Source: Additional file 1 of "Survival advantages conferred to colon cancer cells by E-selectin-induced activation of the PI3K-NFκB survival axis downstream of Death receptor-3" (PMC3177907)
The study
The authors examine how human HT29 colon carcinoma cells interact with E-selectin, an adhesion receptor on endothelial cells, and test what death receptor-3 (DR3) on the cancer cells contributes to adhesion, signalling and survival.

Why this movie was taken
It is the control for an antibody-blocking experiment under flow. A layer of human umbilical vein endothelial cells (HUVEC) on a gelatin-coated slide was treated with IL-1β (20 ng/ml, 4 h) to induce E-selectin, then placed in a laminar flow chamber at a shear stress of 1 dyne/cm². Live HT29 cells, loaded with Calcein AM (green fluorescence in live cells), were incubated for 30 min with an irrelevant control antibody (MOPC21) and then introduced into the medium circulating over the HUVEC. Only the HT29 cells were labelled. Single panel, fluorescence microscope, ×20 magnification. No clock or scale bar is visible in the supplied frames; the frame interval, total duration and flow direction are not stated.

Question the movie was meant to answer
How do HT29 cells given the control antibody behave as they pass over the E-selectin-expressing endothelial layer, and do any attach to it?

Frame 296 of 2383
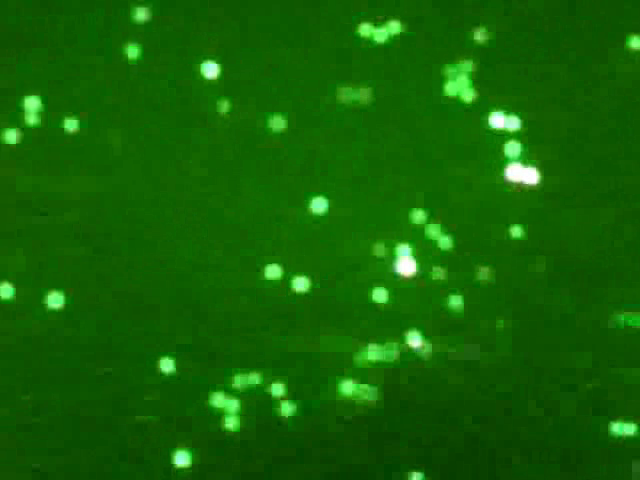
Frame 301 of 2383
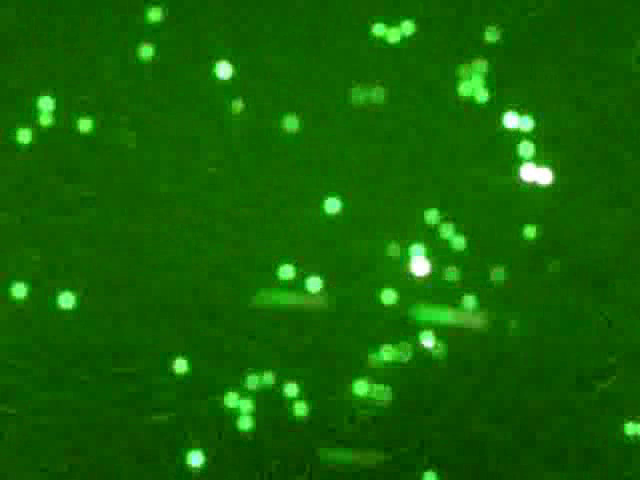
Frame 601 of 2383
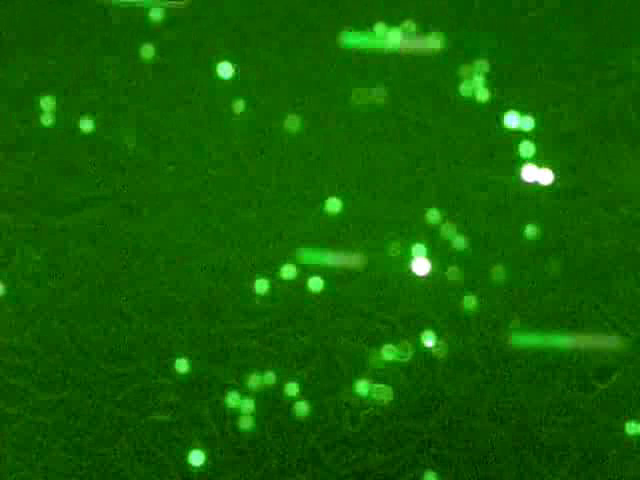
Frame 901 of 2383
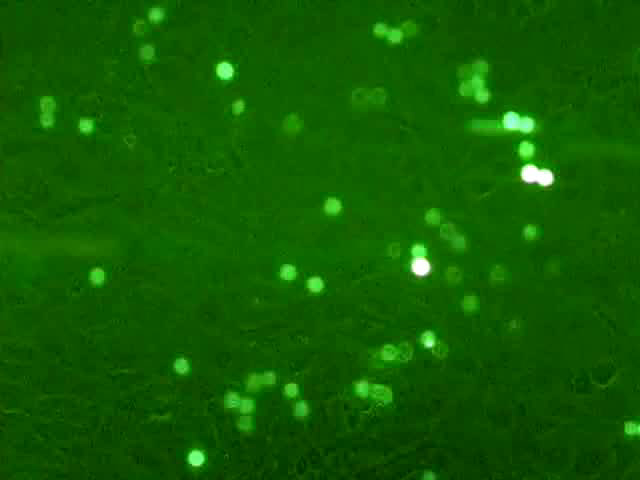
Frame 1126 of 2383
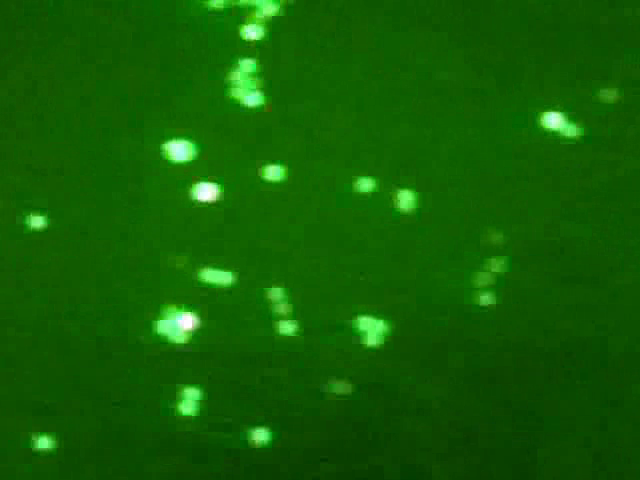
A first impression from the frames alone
Adherent cells leap several diameters and are caught again. Seen: one roller covers more than three diameters in about four frames and is braked over open HUVEC, then rolls faster than before; a dim cell leaps about 14 diameters and stops against a resident. A later roller (1841–1849) repeats the jump and brake over open endothelium. Inference: the last bonds fail near peak drag and new ones form before the cell leaves the wall, so released cells stay near the surface and have a high chance of recapture. The faster second roll suggests that adhesiveness varies by place, not only by cell.

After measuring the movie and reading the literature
Rolling cancer cells slip, drift, then re-stick
In this movie three colon cancer cells stuck to a cultured vessel lining suddenly moved downstream by about 2 to 14 cell widths and stopped again, which fits the well-known jerky stop-and-go motion of selectin rolling, here under a visibly pulsing flow.

Tests that the wider claim needs could not be run or came out against it. No movie lacks E-selectin, the capture rate of fresh passing cells was not obtained, and neither pulse timing nor frequent recapture is supported in this movie.

What is seen is simpler. Three of three named cells moved suddenly and stopped. Roller A crept at 0.17 px/frame, moved 57 px (about three diameters) between frames 769 and 773, then rolled at 0.56 px/frame. Its light was similar before and after and the old site was empty, so one cell is likely. The dim ring cell went about fourteen diameters between 745 and 761 in two runs with a near-stop between, ending against a resident. The third moved about 2.3 diameters and stopped in the open, but was followed only briefly.

The flow pulses: roller steps share a period of about 12 frames in four of four movies, with phase drift that excludes video coding. Streaks shorten at 729, 753 and 777, so the dim cell's first near-stop may be only a trough. Roller A stayed slow through later peaks, so rebinding fits it better. Streak widths do not show the pulse in every movie.

Automatic tracking found downstream steps of at least 17 px in the other three movies: 2 with anti-DR3, 12 with control siRNA, 7 with DR3 siRNA, and none upstream. Only 3 of these 21 were checked by eye, and some span two sampling intervals. Matching cells downstream of vacated sites numbered 1/12 (main), 0/4, 19/44 and 9/18, with 0 of 78 upstream, but most printed matches are moves of less than a diameter.

Release and rebinding is therefore inferred. Release at peak drag is not shown: main gives p about 0.42 (8 cells), and only control siRNA clusters, p about 0.02 uncorrected (31 cells). Recapture looks rare, not high, in main, and roller A itself was lost after 913. Place-dependent adhesiveness rests on one cell that sped up before it leapt.

Figure 1 counts attached cells at 25 minutes, and the passages read mention no leaps or pulsation. Jerky stop-and-go rolling is established for leukocytes, tether breaks give micro-jumps in neutrophils, and HT29 rolling and tethering on IL-1-treated HUVEC is published. What remains new is a few multi-diameter examples in this system: a real but ordinary case.

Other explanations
A) Different cells exchanged at the site. For: the leap falls between decoded frames, many cells pass, blob distorted at 769. Against: similar light and row (y 286 to 283), emptied site, 0 upstream matches. How unusual roller A's brightness is among all cells was not measured. About 8% roller A, about 20% dim cell, which had no photometric test.
B) Flow trough, not rebinding, stops the cells. For: short streaks at 729, 753, 777; the dim cell's first near-stop (749-753) is in a trough and it then runs again. Roller A also stopped just before the 777 trough. Against: A stayed slow through several later peaks. About 60% for the dim cell's first pause, about 5% for roller A's lasting stop; the third cell was seen too briefly to exclude it.
C) Video coding or camera motion. Against: neighbours still, pulse phase drifts, large moves downstream only. About 2%.
D) A membrane tether lengthens or breaks without full release (micro-jump). For: known in neutrophils. Against: moves of 3-14 diameters are long; not resolvable here. About 15%, overlapping the main explanation.

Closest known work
Nearest in behaviour, PMC1839892 (opened): leukocyte rolling is an irregular, jerky stop-and-go motion with highly fluctuating velocity from few bonds. Same kind of motion; differs in being leukocyte/P-selectin simulation where a cell with no bonds is removed, not recaptured.
Nearest in system, PMC10560084 (opened): HT29 on IL-1-treated HUVEC at 0.25 dyn/cm2, scored as firm adhesion, rolling or tethering; no leap or recapture data in the passages read.
PMC4928115 (opened): neutrophil micro-jumps when tethers break on P-selectin; a very large jump after several breaks.
PMC2824748 (opened): lists jerky stop-and-go as an established leukocyte attribute.
PMC5663538 (abstract and introduction passages only): rolling on E-selectin is highly persistent in metastatic and leukocytic cells; not individual leaps.
PMC4694797 (opened): ligand-coated beads roll transiently on L-selectin.
PMC9508572 (search abstract only): peristaltic pumps best model pulsatile flow.
Left as new: only individual multi-diameter examples for HT29 on HUVEC in a pulsing chamber. Search covered open PubMed Central titles and abstracts only.

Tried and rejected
Encoding as cause of the 12-frame rhythm: rejected by phase drift, the same period with 5-frame sampling, and no 12-frame sharpness cycle. 
Pulse locking of large leaps: scattered phases. That phase reference was partly circular, so it was rebuilt from small steps only; of four movies only siCtrl clustered. 
Streak analysis was mixed: a 12.05-frame peak in streak counts in main and in streak widths in anti-DR3 and siCtrl, none in siDR3; median widths by phase flat in siCtrl. 
Loose matching of track ends and starts gave upstream false pairs (3, 2, 23, 1 across movies), so brightness-matched tests with upstream controls replaced it. 
A possible earlier jump of roller A (381-397, x 339 to 297) was not checked by eye and is not counted. 
First detection script returned nothing; rerun as a check. 
Not obtained: capture rate of fresh passing cells (223 in-focus streak detections, a check, but new tracks mix true arrests and tracking breaks); visual check of the other 18 automatic leaps; brightness distinctiveness of roller A.

